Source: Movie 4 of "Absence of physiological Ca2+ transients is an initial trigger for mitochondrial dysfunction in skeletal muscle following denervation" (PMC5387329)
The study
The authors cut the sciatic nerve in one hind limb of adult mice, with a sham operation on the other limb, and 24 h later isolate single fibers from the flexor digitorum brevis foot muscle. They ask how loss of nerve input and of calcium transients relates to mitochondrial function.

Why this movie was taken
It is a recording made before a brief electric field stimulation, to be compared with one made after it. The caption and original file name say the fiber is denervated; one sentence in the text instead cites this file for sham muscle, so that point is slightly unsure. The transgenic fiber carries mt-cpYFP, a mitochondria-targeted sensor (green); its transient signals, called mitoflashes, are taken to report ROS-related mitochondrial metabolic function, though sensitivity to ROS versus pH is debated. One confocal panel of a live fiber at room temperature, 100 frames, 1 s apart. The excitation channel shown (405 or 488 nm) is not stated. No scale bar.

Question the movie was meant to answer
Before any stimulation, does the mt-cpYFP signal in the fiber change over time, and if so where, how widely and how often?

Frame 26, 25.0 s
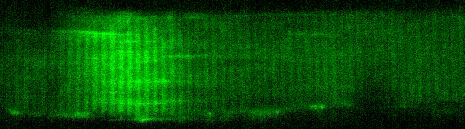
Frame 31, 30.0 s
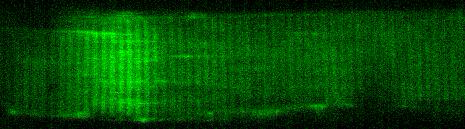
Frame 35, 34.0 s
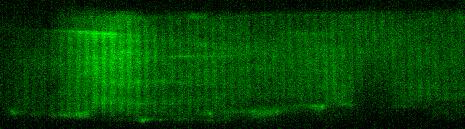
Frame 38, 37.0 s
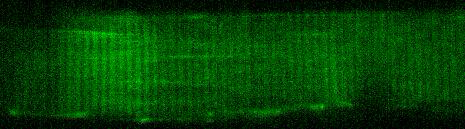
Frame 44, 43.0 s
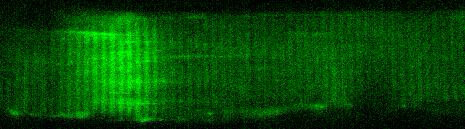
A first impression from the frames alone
Last recruited, first to recover: the wave turns back toward its origin. Seen: in both events the farthest mitochondria light up last and switch off first, so the lit zone grows and then shrinks from the far side while the origin stays active. In the second event the recruits reach almost the same strength as the origin, yet still shut off early. Inference: a self-sustaining relay with a fixed flash duration should let the origin recover first. The reverse order suggests that recruits need continuing drive from the origin, for example a diffusing messenger above a threshold, or that recovery capacity is graded along the fiber.

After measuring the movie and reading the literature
Muscle mitochondria: last to flash, first to stop
In one denervated mouse muscle fiber, two flashes of a mitochondrial sensor spread along the fiber in about two seconds and then shrank back toward where they began, a pattern already known from stressed heart cells, while in a second denervated fiber the largest flash stopped in nearly the opposite order.

What could not be tested comes first. This recording has no membrane potential, ROS, pH or calcium channel beside the sensor, and nothing was done to the origin during a flash, so the cause of the pattern is inference. The reader's order also came out reversed in the largest event of the other denervated fiber.

In this fiber the order itself is plain. It holds in 2 of 2 large events. In the second flash, bands from x=132 to 216 px light in strict order away from the origin and go dark in exactly the reverse order (rho -1.00, n=15). Time above half-maximum falls from about 13 s to 3 s. The first flash does the same to x=192 (rho -0.99, n=11); beyond that it is too dim to trust, and including those bands weakens the fit. The zone shrinks on its left flank too. Recruits reach 2.4-2.6 times baseline against 2.9 at the origin, so a dim hill crossing a threshold does not explain it, and I found no movement, saturation or repeated frames.

The reader's reasoning is half right. One fixed flash duration is excluded. A relay as such is not: models of ROS-induced ROS release are relays and give last-in/first-out recovery, and heart cells show it. A fixed gradient along the fiber fits poorly here, because the duration profile moves 24-30 px outward in the larger second event, along with the rim. Duration follows distance from the edge of the event, or a changed state of the tissue; I cannot separate these.

Movie 1 limits the claim. Of its 5 zone-events, 1 shows the order clearly, 3 lean toward it without significance, and the largest is opposite (rho +0.80): the first-lit zone goes dark by a front of about 11 px/s while later recruits stay lit to the end. Local durations repeat there, which favours graded recovery in that fiber. None of 6 zone-events in the CsA movie shows the order, though their onsets differ by less than a frame. Sham and after-stimulation movies cannot be used.

At about 50%, I read Movie 4 as a regenerative wave with slower recovery from its rim, as in PMC7519669. The source paper shows the fiber as a first image and peak map, labelled denervated, and in what I read gives no recovery order. What is left as new is the setting, one denervated skeletal fiber without a targeted laser trigger, plus one contrary event in a second fiber.

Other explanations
1. Recruits need continuing drive from the origin: about 15%. For: origin outlasts recruits in 2 of 2 Movie 4 events; rim-anchored durations would also fit a messenger that falls with distance. Against: origin brightness is near plateau while recruits fail, so drive would have to fall unseen; in Movie 1 (1 event) the first-lit zone x 36-108 is dark by 54-60 s while x 150-310 stays about 2-fold bright to 99 s. That meets the reader's refutation, in another fiber; the late zone may sustain itself.
2. Fixed gradient of recovery capacity: about 10% for Movie 4, where the profile shifts 24-30 px between events. It stays viable for Movie 1, where local durations repeat (x=60: 7.5 and 7.4 s; x=84: 9.8 and 10.7 s).
3. State-dependent recovery time after the first flash (tissue sensitised, no travelling recovery signal): about 20%. For: event 2 is longer everywhere on the right flank. It is not separated from the best explanation by these data.
4. Fixed-duration relay: rejected in Movie 4, 13 s down to 3 s within one event.
5. Dim hill crossing a threshold, or scattered light: rejected for x<210 in event 2 (own half-maximum, near-equal plateau); not rejected beyond x 228, nor for event 1 beyond x 192.
6. Movement, focus, bleaching, saturation: under 5%.

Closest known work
Nearest: PMC7519669 (opened), model of ROS-induced ROS release in heart: last-in/first-out diamond, faster outward than inward front, extent and total duration growing each cycle. Same: all four features. Differs: simulation of heart mitochondria with membrane potential.
PMC2813265 (opened): model plus cardiomyocyte images, mitochondria that depolarized last were first to repolarize. Same: the order. Differs: heart, laser flash, TMRE.
PMC2946926 (opened): skeletal muscle flashes as discrete coherent arrays that do not simply propagate at rest. Differs: no wave or recovery front in the passages read.
PMC3981180 (opened): pH flashes that spread between contiguous mitochondria. Differs: no spatial recovery order in the passages read.
PMC8304904 (opened): mt-cpYFP flashes in FDB fibers with altered CypD; no recovery order in the passages read.
PMC5387329 (source): infers ROS-induced ROS release from flash size.
Left as new: the same pattern in a denervated skeletal fiber without a targeted laser trigger, and the one opposite case in Movie 1.

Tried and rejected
- Fixed flash duration: rejected.
- SVD separability: 98% and 95% in the first mode, so on this test the events look nearly separable; it is too blunt to show the timing and was replaced by band-wise half-maximum times.
- Fixed place-by-place duration in Movie 4: fails, needs a 24-30 px shift.
- CsA movie as comparison: no order in 6 zone-events, onset spread below one frame.
- Sham and after-stimulation movies: not testable.
- Event 1 beyond x=192: unreliable half-maximum offsets.
- Searches for recovery order in skeletal muscle: none found.
- Scale: Fig. 2 A8 bar gives about 0.19 um/px if the panel spans the movie; stripes of 8.5 px would be about 1.6 um, so speeds in um/s are only rough.
- Not run: fitted diffusion or relay models; any perturbation of the origin (not possible from a recording).

